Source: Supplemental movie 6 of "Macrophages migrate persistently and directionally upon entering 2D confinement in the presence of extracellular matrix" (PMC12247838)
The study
The authors place mouse bone marrow-derived macrophages in wells punched in a 1% agarose gel on a glass-bottom dish, film cells under the gel (2D confinement), and test how confinement and surface-bound fibronectin affect migration.

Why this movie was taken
It is part of the experiment with a fibronectin gradient. Fibronectin (250 µg/mL) is loaded in a central source well and spreads under the agarose. The (+) label means the side of the cell well facing the source, where fibronectin increases toward the centre; Zone 2 is the field one view (about 665 µm) beyond the well-edge field. Cells are functionally wild type, with no inhibitor described. Single greyscale panel, apparently transmitted light (relief contrast, 20X); no fluorescence is visible. The assay was imaged every 10 min for 16 h; no clock is printed. Scale bar 100 µm. Well spacing (1.25 or 2.5 mm) and the gradient's direction in the frame are not stated.

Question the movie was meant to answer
How do macrophages move under agarose on the side facing the fibronectin source, in direction, speed and path shape?

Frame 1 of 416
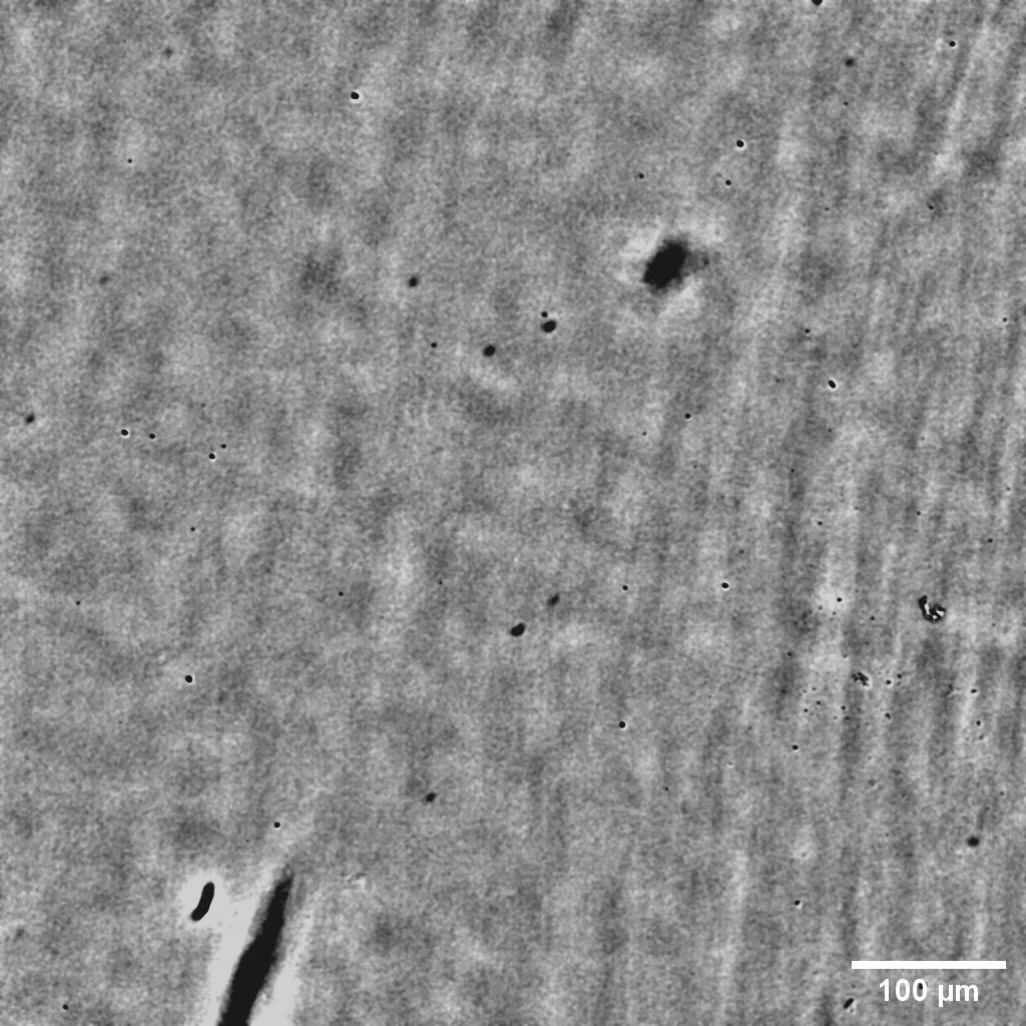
Bone marrow-derived macrophages are being asked to leave their well and crawl through the thin space between glass and a 1% agarose gel, which presses on them from above and flattens them. Macrophages generally move by actin polymerisation pushing a lamellipodium forward while myosin contraction retracts the rear. Integrins, including α5β1, can bind fibronectin on the glass and couple that actin flow to traction, but confined leukocytes can also move with little adhesion. Here fibronectin spreading from the source well should coat the surface more densely toward the source. The experiment therefore tests whether bound ligand steers the cells (haptotaxis), changes their speed or straightens their paths.

At the start, this region appears uncolonised: I see no flattened cell with a lamellipodium or nucleus. The scattered specks are only a few micrometres across, too small for intact spread macrophages, and the larger dark bodies, some blurred, are more likely debris or gel defects, though a single frame cannot exclude a rounded cell. An empty field fits its position, about 665 µm beyond the well-edge field, so cells that appear later will probably have migrated in under the gel. The fibronectin itself is unlabelled, so neither its gradient nor its direction can be read here.

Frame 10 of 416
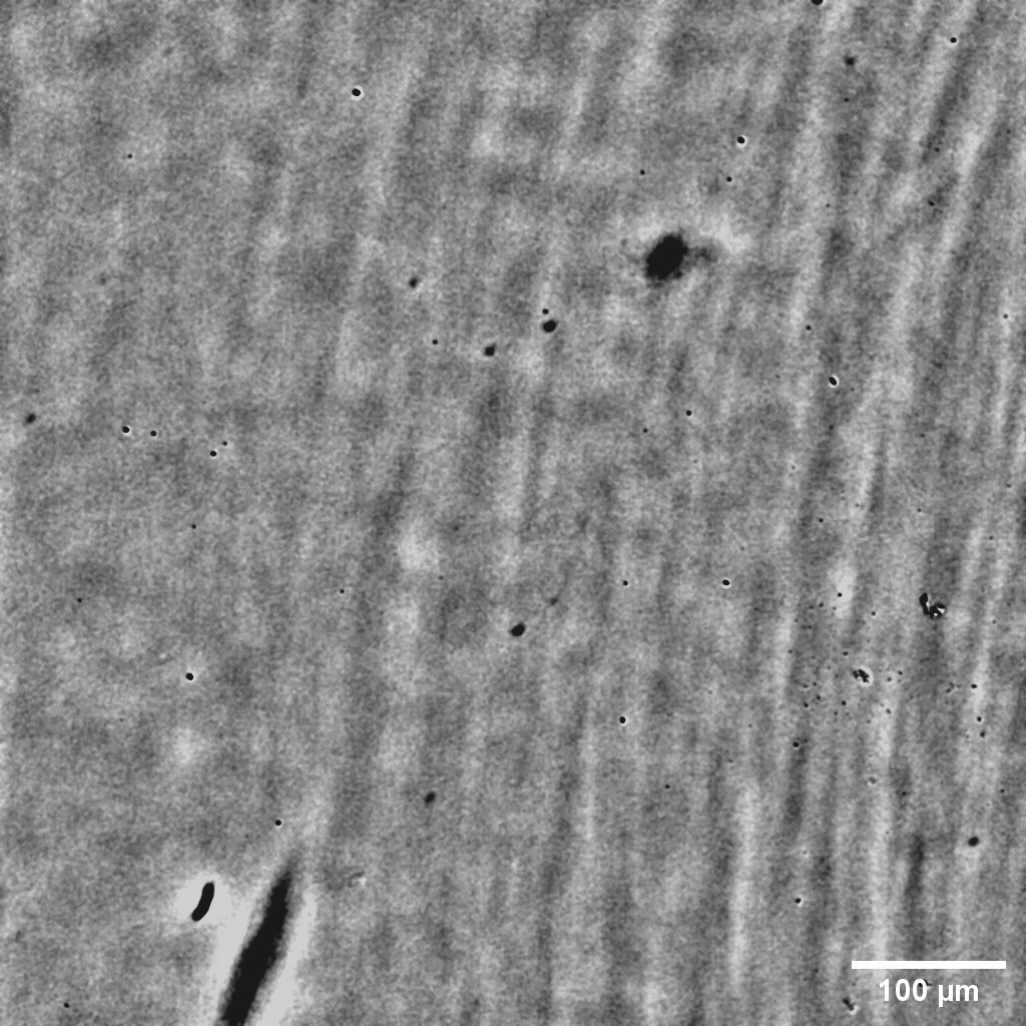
The macrophages have still not reached this region, so neither movement nor a response to fibronectin can be scored yet. No lamellipodium or cell body enters the field. Most small specks shift by about 2-3 µm in broadly the same direction, as a drifting sample would. Crawling cells would move independently and change shape.

The agarose above may be changing, though. Broad parallel bands, faint at the start and mostly on one side, become stronger and reach further across the field through the interval. They are far too long and diffuse to be cell edges, so they probably reflect gel swelling, relaxing or wrinkling, although a focus change could also bring them out. If the gel is deforming, the height of the confined space could vary locally, which is a possible mechanical influence on migration besides fibronectin.

One refinement: the rod-shaped body and a few of the larger dark specks stay put while the rest drift, and they sit at the same place in other films from this study. They are dirt in the optics, not gel defects.

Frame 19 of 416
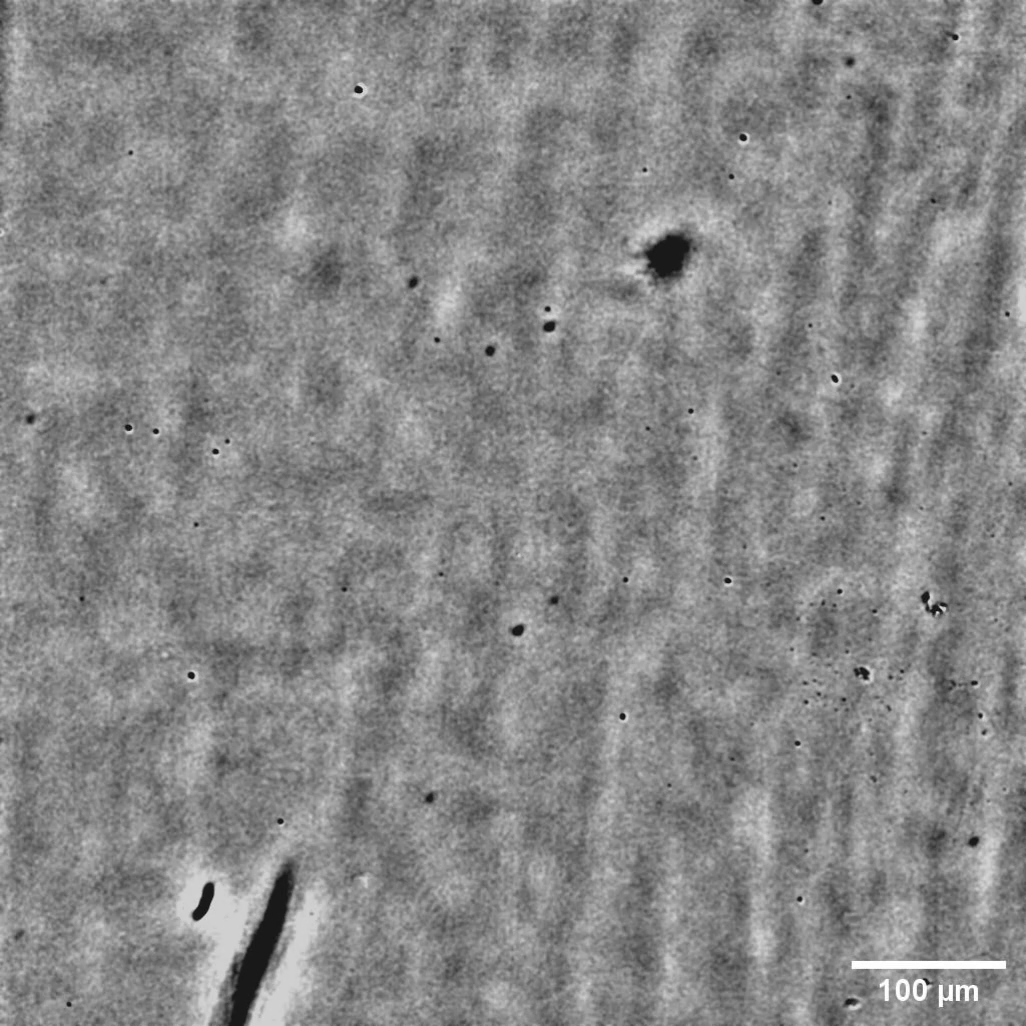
The macrophages still have not colonised this region: no lamellipodium, flattened body or retracting rear can be followed across the interval, so direction, speed and path shape remain unmeasurable. The small specks again shift by only about 2 µm in broadly the same direction, none of them travelling alone, so that is not migration. A small bright patch has appeared at one edge of the field, on the more strongly banded side. It could be the halo of a first arriving cell, but I see no cell body, so it needs later frames.

The bands I attributed to the agarose have softened and broken up instead of strengthening further. That weakens my suggestion of progressive gel wrinkling; relaxation of the gel after handling or a change in focus fits better, and any effect on the height of the confined space remains a guess. The continued absence of cells is expected if they must first crawl here from the well, and says nothing yet for or against guidance by fibronectin.

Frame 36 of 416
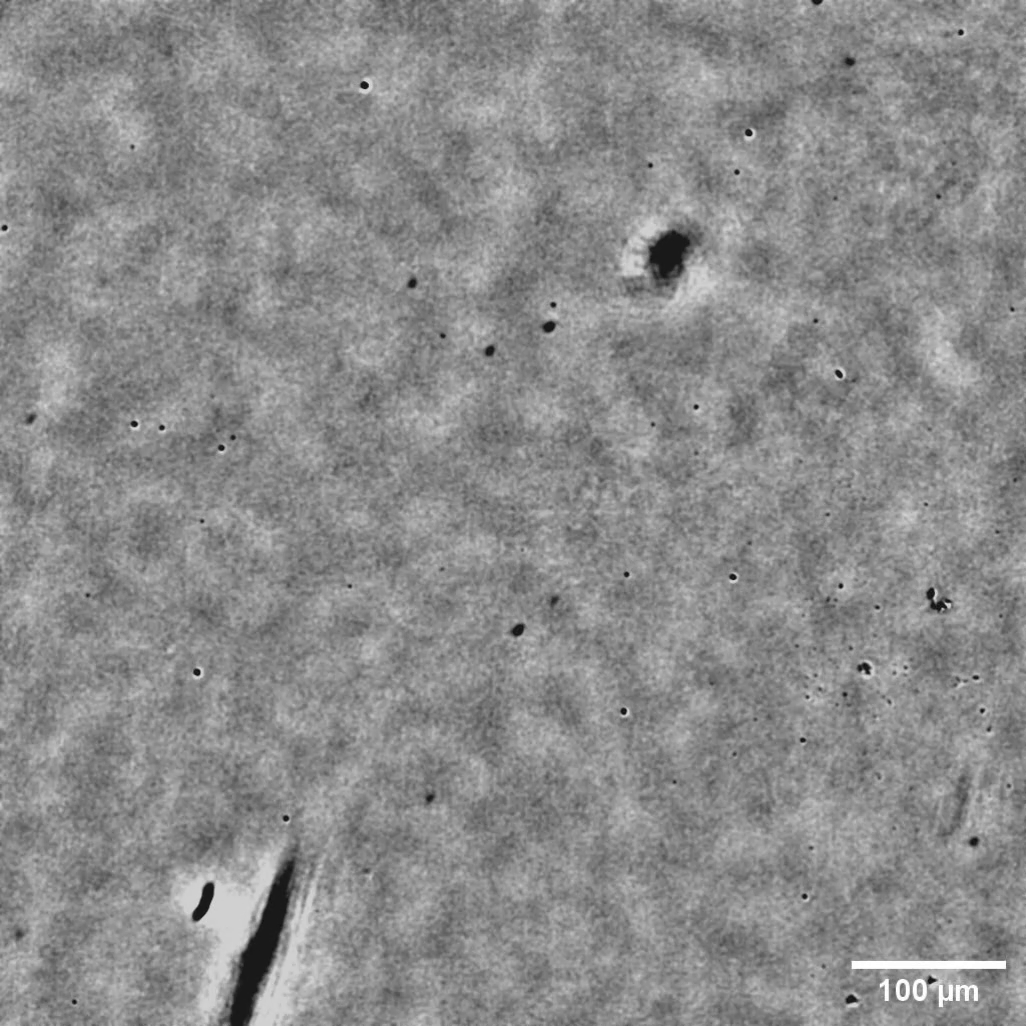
The macrophages have still not entered this region, so the system remains in its arrival lag, now about 80 min long, and guidance by fibronectin cannot yet be tested. No lamellipodium or cell body advances from any side. The bright patch I considered a possible first cell has faded without a cell following it, so it was probably background. A short cluster of fine streaks has appeared and stayed near that same side, but it has no cell body or advancing edge and does not read as a migrating cell.

The small specks reveal something else: they move as two groups. Both drift about 3-4 µm in a shared direction, but one group also slides about 3 µm further toward the banded side. Two layers are therefore slipping past each other, probably the agarose over the glass, so the ceiling that confines the cells may be moving as well as pressing.

The long bands faded progressively and are now essentially gone, leaving diffuse mottling. This fits an early disturbance of the agarose that is settling, though a focus change remains possible.

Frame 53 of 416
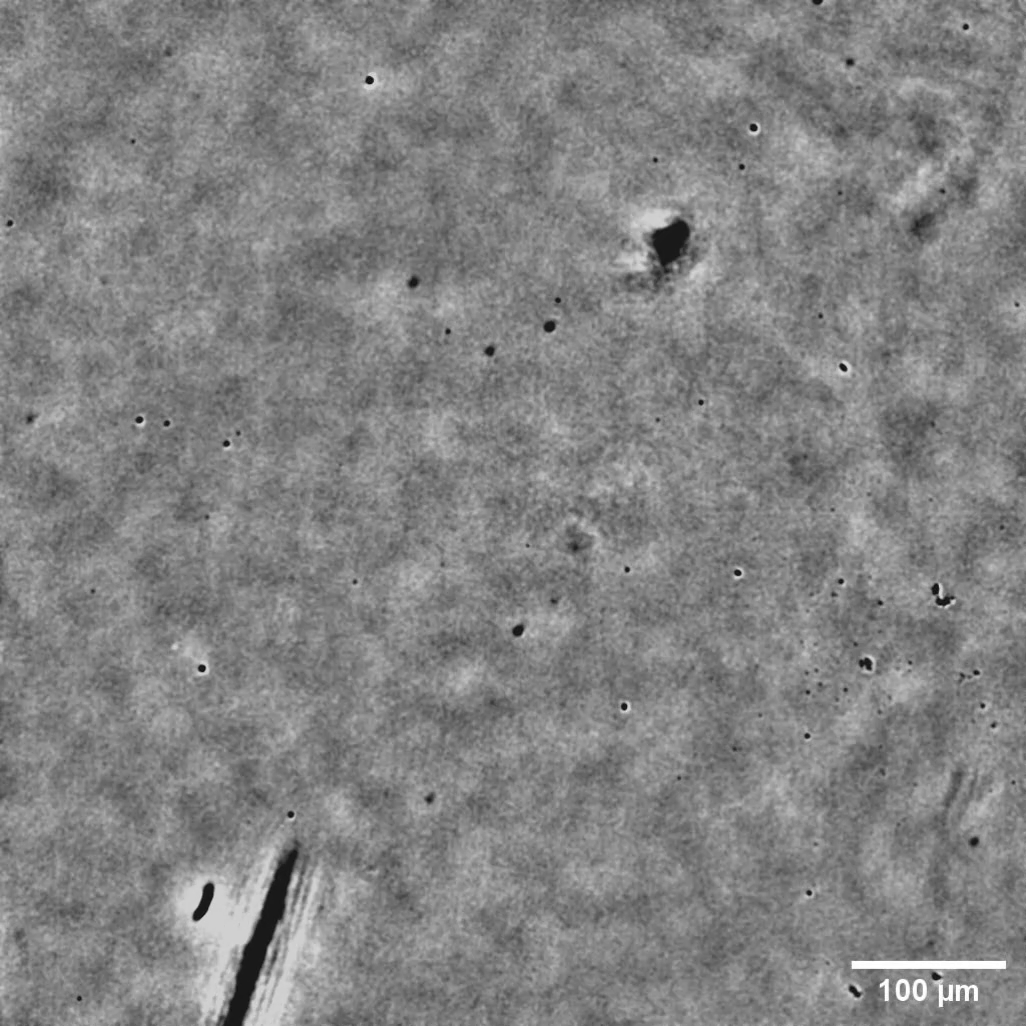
The macrophages have still not visibly colonised this region, so fibronectin guidance remains untested. No lamellipodium, nucleus or retracting rear can be followed. The two groups of small specks keep slipping past each other, by another 3 µm, which supports continuing movement of the gel over the glass.

Two faint, textured patches have developed, one near the middle of the field and one on the side beyond the large blurred dark body. Each changes form over the interval and ends with a small darker spot. They could be very thin or out-of-focus cells, but they are barely above the background mottling, have no leading edge and make no clear directed advance. Disturbances in or above the agarose are at least as likely.

The large blurred body has changed from rounded to more angular, with a rearranged halo, so it is not fixed dirt in the optics. Without a protrusion or sustained travel, it is probably material or a defect in the gel whose appearance changes with focus or slow gel movement, rather than a crawling macrophage.

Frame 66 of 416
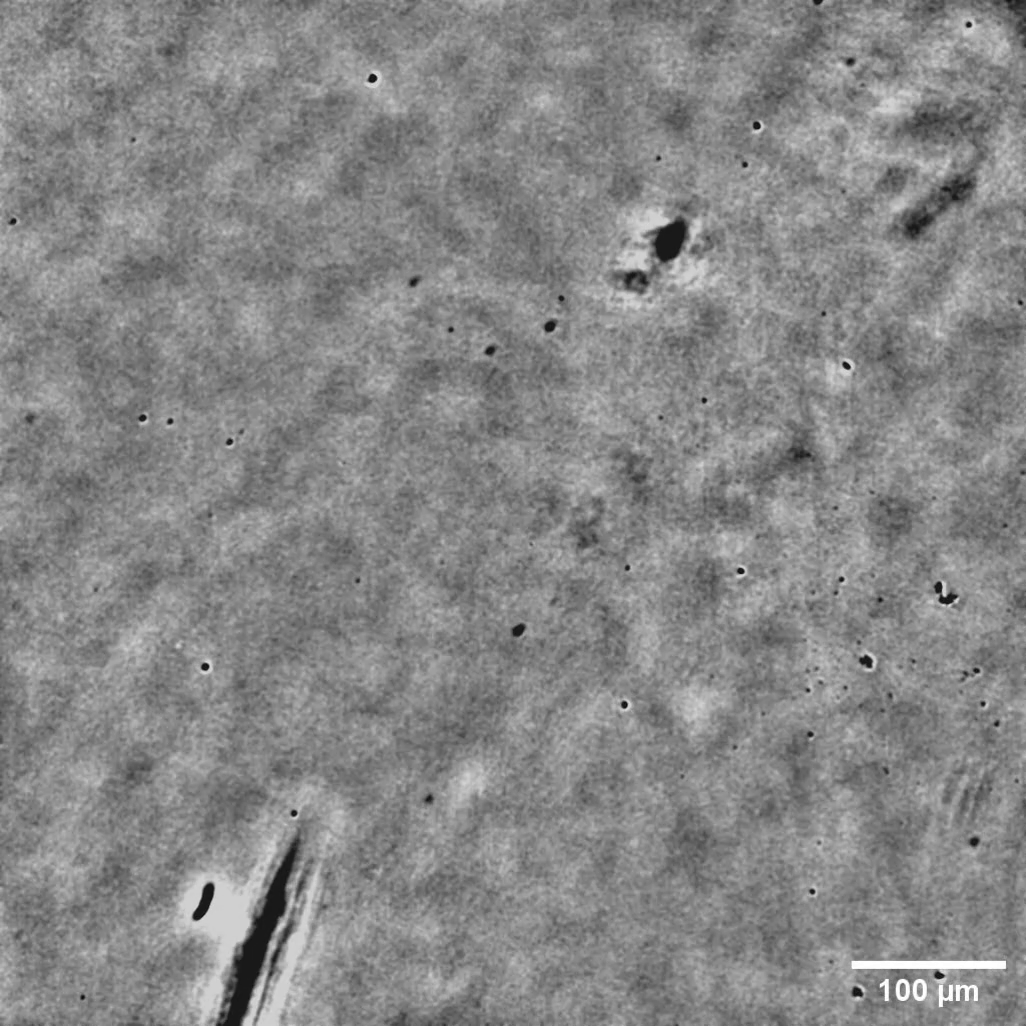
The macrophages still cannot be identified with confidence here, so fibronectin guidance remains untested. The best candidate is the patch beyond the large blurred body, whose dark spot has lengthened into a grainy streak about 50 µm long. An elongated macrophage could be that size, but the streak's inner end stays nearly in place, and there is no clear lamellipodium, nucleus or retracting rear. It grew in place rather than travelling, while similar blurred bands strengthened around it.

The patch near the middle has also failed to advance, which weakens the idea that it is a crawling cell. Beside the blurred body, diffuse material has condensed into a separate dark spot as the main body narrowed, again without sustained travel. The specks remain sharp while these features are soft, so the changes probably lie in or above the agarose, perhaps from local gel deformation or fluid loss. That would partly revive my idea that the gel is not fully settled, but very thin or out-of-focus cells remain possible.

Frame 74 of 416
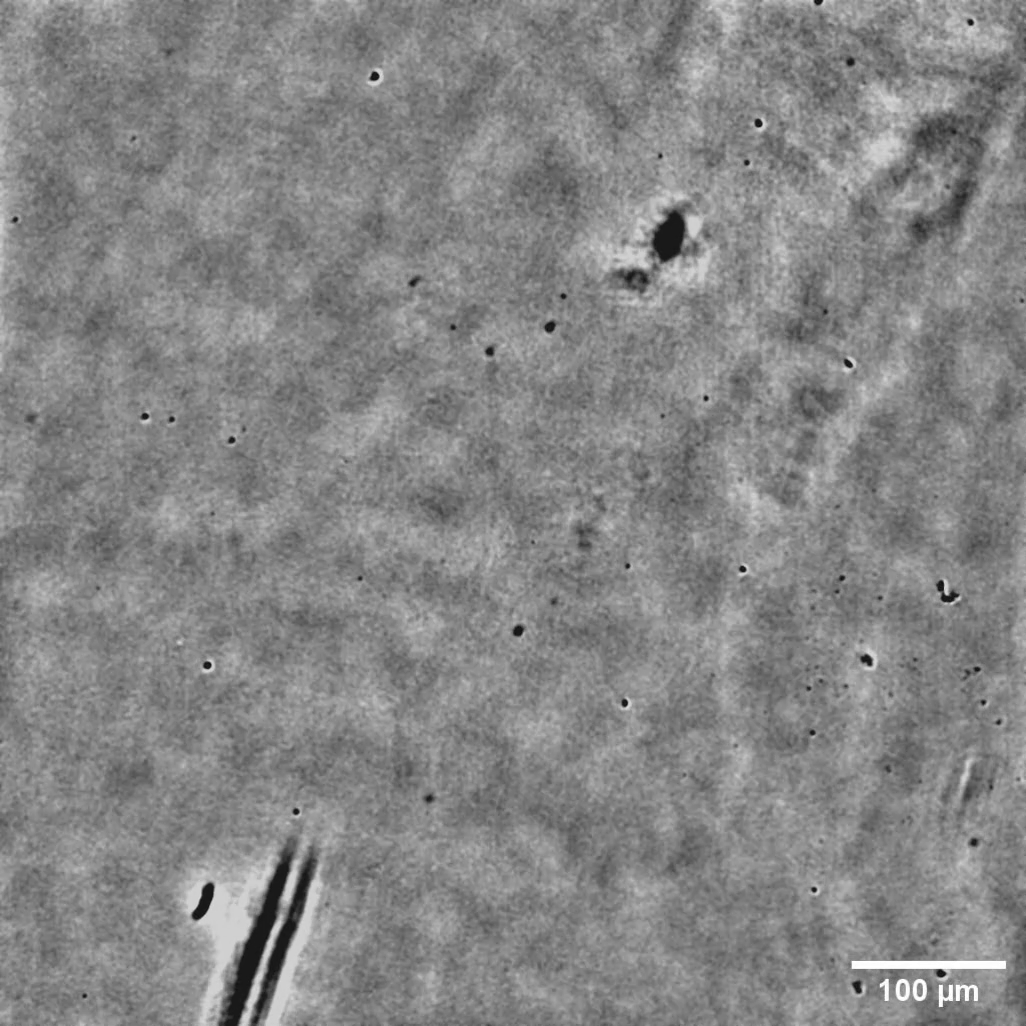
The macrophages may be starting to enter this region, but no cell can be confirmed, so guidance by fibronectin remains untested. The grainy streak I considered the best candidate did not persist as one body: it weakened, then became one side of a loop roughly 60-70 µm across with a paler interior. Below it, a second faint patch has grown to nearly 100 µm long, with a paler border on one flank. A very thin, flattened macrophage could look like this, but neither patch has a clear nucleus, lamellipodium or retracting rear, and their outlines re-form rather than travel coherently.

The clearest sustained change is in the long dark band near the isolated rod-shaped body: its thin side lines have thickened into a second parallel band. This is far too long and straight for a typical macrophage, and probably a crease or tear in the agarose. Its change supports continuing local gel deformation, although a focus shift could contribute. Local deformation could also produce the soft patches, so they are not yet evidence of migration.

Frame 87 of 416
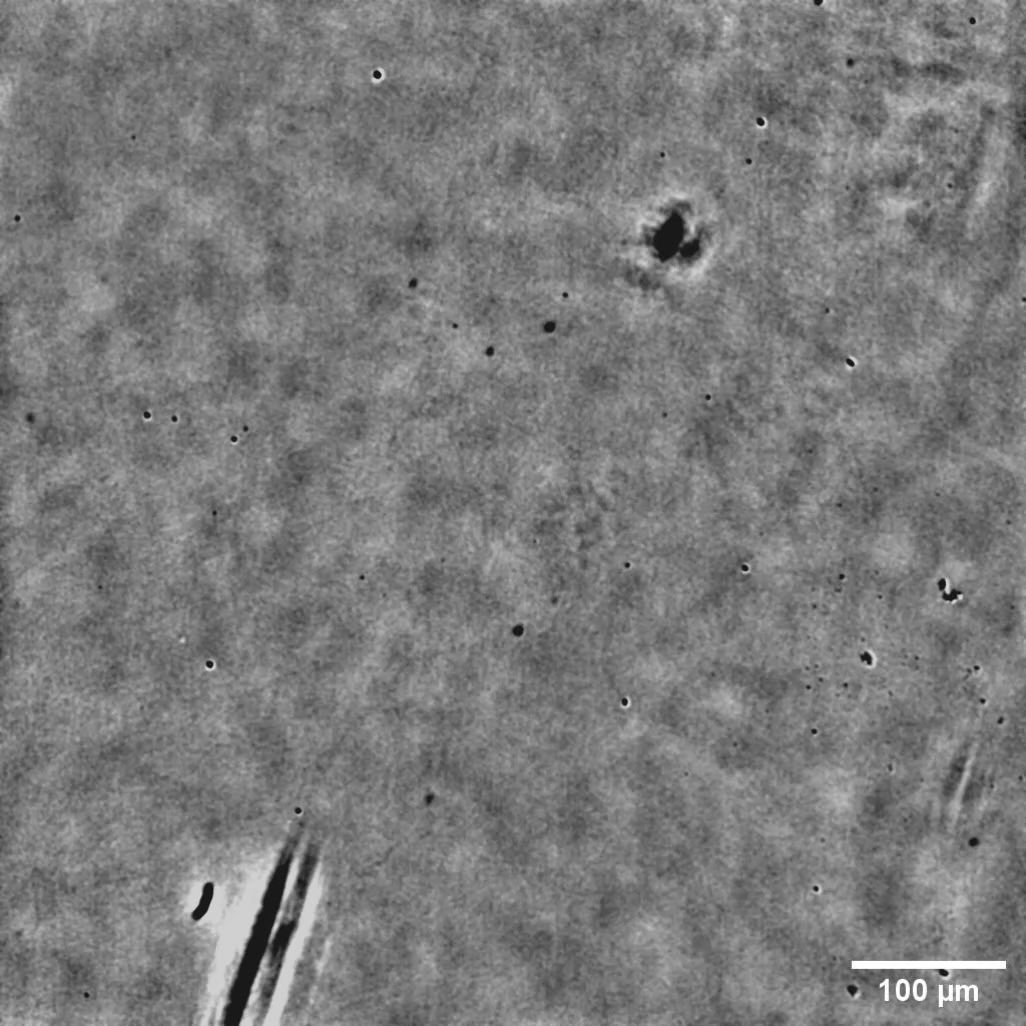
The macrophages have still not demonstrably entered this region, and my suggestion that they may be starting to arrive now looks too strong. The loop broke into disconnected streaks. The long patch below it first shrank to a dark spot about 20 µm across, then faded almost completely, with no cell seen crawling away. A macrophage that rounds up or retracts should leave a compact body, and a dying one usually leaves a remnant; neither remains here. The patch near the middle is still only a faint grainy area, and it has not advanced.

Features within or above the agarose explain this better. Beside the large blurred body, one dark spot faded as another darkened on the opposite flank, while the main body stayed in place. The second band of the crease became uneven as fainter parallel lines appeared beside it. The gel or fluid above is probably still shifting, with focus change possibly contributing. Fibronectin guidance remains untested.

